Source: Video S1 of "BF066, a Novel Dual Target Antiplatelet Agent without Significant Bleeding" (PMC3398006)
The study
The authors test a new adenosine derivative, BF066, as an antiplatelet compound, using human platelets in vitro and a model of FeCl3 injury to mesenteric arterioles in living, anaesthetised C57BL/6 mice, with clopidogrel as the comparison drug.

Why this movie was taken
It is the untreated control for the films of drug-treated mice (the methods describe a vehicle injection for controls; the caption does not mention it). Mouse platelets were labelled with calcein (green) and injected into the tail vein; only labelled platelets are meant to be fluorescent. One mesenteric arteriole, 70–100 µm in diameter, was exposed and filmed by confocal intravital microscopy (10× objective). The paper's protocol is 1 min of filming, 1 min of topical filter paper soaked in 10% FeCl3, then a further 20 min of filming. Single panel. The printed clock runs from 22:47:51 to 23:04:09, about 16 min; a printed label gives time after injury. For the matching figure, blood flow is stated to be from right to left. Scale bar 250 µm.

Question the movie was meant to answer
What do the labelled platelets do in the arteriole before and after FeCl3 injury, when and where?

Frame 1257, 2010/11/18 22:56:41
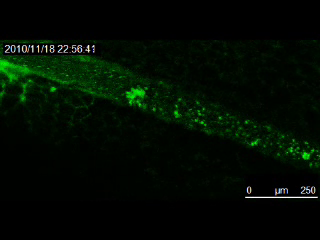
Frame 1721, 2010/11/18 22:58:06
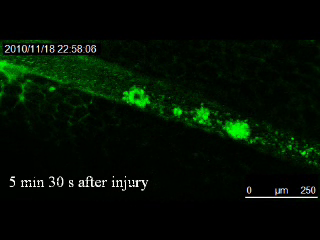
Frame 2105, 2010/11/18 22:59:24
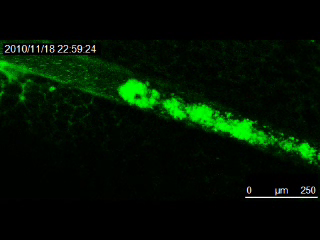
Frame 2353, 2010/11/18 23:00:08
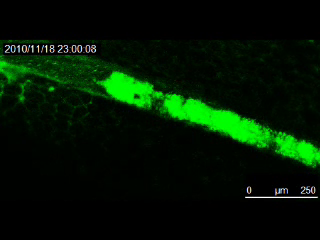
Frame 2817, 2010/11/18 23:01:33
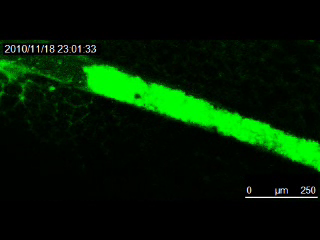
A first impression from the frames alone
Near-synchronous growth surge at sites hundreds of micrometres apart. Seen: after minutes of turnover, platelet masses that were holding or loosening at 22:58:35–22:58:53 are all larger by 22:59:20, including a new one at the far end. Boundary and middle masses lead slightly. Lumen and fat signal do not brighten similarly, so a gain change is unlikely. Inference: a shared switch, such as a thrombin threshold, falling flow or a rise in platelet delivery, fits better than independent local growth. A fast wave from one site to the next is still possible because about 10 s are missing.

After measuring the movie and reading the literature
Separate clots start growing within about 35 seconds
In one injured mouse arteriole, all seven measured stretches of vessel went over to fast platelet build-up about six minutes after injury, not all at once but over about 30 to 39 seconds, broadly from the end next to uninjured vessel towards the far end; the cause is untested.

What cannot be tested comes first: no thrombin, fibrin, ADP or flow-velocity measurement exists, and only one untreated vessel was filmed for release. The cause of the growth surge is therefore open, as is whether it is general.

What is seen: about six minutes after FeCl3 injury, 7 of 7 measured zones of this arteriole go over to fast platelet build-up. Beforehand the boundary, 650 and 740 µm masses were shrinking, the 870 µm mass had grown and then held, and the three far zones held few platelets. By 22:59:40 all had grown, and the vessel went on to fill. Fat, free lumen and background stayed steady, so gain, drift and focus do not explain it.

It is not one simultaneous jump. The film is cut between frames 1989 and 1996 and the clock leaps 10 s. Depending on threshold, 2 to 5 of 7 zones had begun sustained growth by the cut, and onsets span 20 to 39 s (35 s by broken-line fit). Zones nearer the left end tend to start first (correlation 0.65–0.86; not significant at the lowest threshold, and zones are not independent), but the far right edge precedes a nearer zone, so a travelling front is not shown. The cut and a compression refresh near frame 2101 make the change look more abrupt.

One measurement weakens the idea of a special switch: about 100 s before the cut, the 740 and 870 µm masses also began to grow 1–7 s apart, and the 740 µm mass then shrank. Aligned starts therefore happen without occlusion.

The simplest account, inferred, is that one filter paper injured the segment together, so neighbouring clots mature on a common clock and then help each other through released agonists and shelter from flow. A thrombin threshold is compatible (model in PMC13004377) but unmeasured. Falling flow is untested, because my streak measure did not detect even the later slowing. Greater delivery of labelled platelets is unlikely. The first reader's shared switch cannot be separated from shared injury age.

The two drug-treated films form no comparable thrombi, so they neither repeat nor contradict this.

The paper reports thrombi at 5.5 min and blockage at 12 min; Figure 6 stills fall on either side of the event and no onset curve is given. Related FeCl3 papers, in the passages opened, give occlusion or initial-thrombus times. No site-by-site onset comparison appeared in the searches, limited to open papers.

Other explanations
1. Thrombin or fibrin threshold along the segment (a specific form of the above). FOR: growth turns lasting; a 2026 model has threshold-like thrombin activation with an ADP burst and FeCl3 occlusion (PMC13004377). AGAINST or missing: no reporter. About 0.2.
2. Falling flow as the boundary mass narrows the vessel. FOR: that mass is among the first to grow and later fills the vessel. AGAINST: streak shape in left lumen shows no change through the surge (horizontal index 0.19–0.26), but the same measure failed to show the later slowing, so flow is untested. About 0.15.
3. Propagation along the vessel, about 20 µm/s (inference). FOR: position–onset correlation 0.65–0.86. AGAINST: far2 precedes far1; zones are few and not independent; the direction is against the stated right-to-left flow, which does not suit carried agonists, although back-pressure could act upstream. I could not verify flow direction. About 0.1.
4. More labelled platelets delivered. AGAINST: left-lumen brightness does not rise (49–51 to 47–51). Below 0.05.
5. Splice, gain or focus artefact as the full cause. AGAINST: zones 650, 740 and boundary turn upward before the cut, far1 after it, and reference tissue is steady. The cut does exaggerate abruptness. Below 0.05.
6. Chance alignment of independent zones. Cannot be excluded with one vessel; the earlier paired start at 740 and 870 µm shows that aligned starts occur without an occlusive surge. About 0.05–0.1.

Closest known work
Nearest: PMC13004377 (opened in passages), a model with thrombin threshold, ADP burst and a switch between occlusive and non-occlusive FeCl3 thrombosis. Same: FeCl3 and runaway growth to occlusion. Differs: simulation in carotid geometry, no comparison of onset at separate sites in the passages read. Left as new: only a measured 20–39 s stagger of growth onset among seven zones of one vessel.
PMC4627739 (opened): continuum arteriole model with auto-wave growth. Differs: rate coefficient shown about 5e-7 m/s against an apparent 20 µm/s here; no multi-site in vivo data in the passages read.
PMC3733958 (opened): calcein platelets, FeCl3 mesenteric arterioles; same preparation, occlusion times only in the passages read.
PMC5344406 and PMC10644720 (opened): FeCl3 mesenteric arteries, rhodamine; occlusion or initial-thrombus times, no site-by-site onset in the passages read.

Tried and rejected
Gain, drift and tissue-focus change: rejected with fat, lumen and background controls. Labelled-platelet delivery rise: not seen. Flow by streak shape: first masks suggested a change after frame 2300 but lay close to the advancing thrombus; a narrower mask gave no reliable change, and the test lacks a working positive control, so no conclusion on speed or direction. S2 and S3 area counts include printed labels, seen as block steps, and were not read as biology. A strict synchronous jump: rejected by staggered onsets at four thresholds. A clean travelling front: not supported, far2 precedes far1. The order within the left three zones is unresolved. The surge as the first or only aligned start: rejected, because 740 and 870 µm started 1–7 s apart earlier.

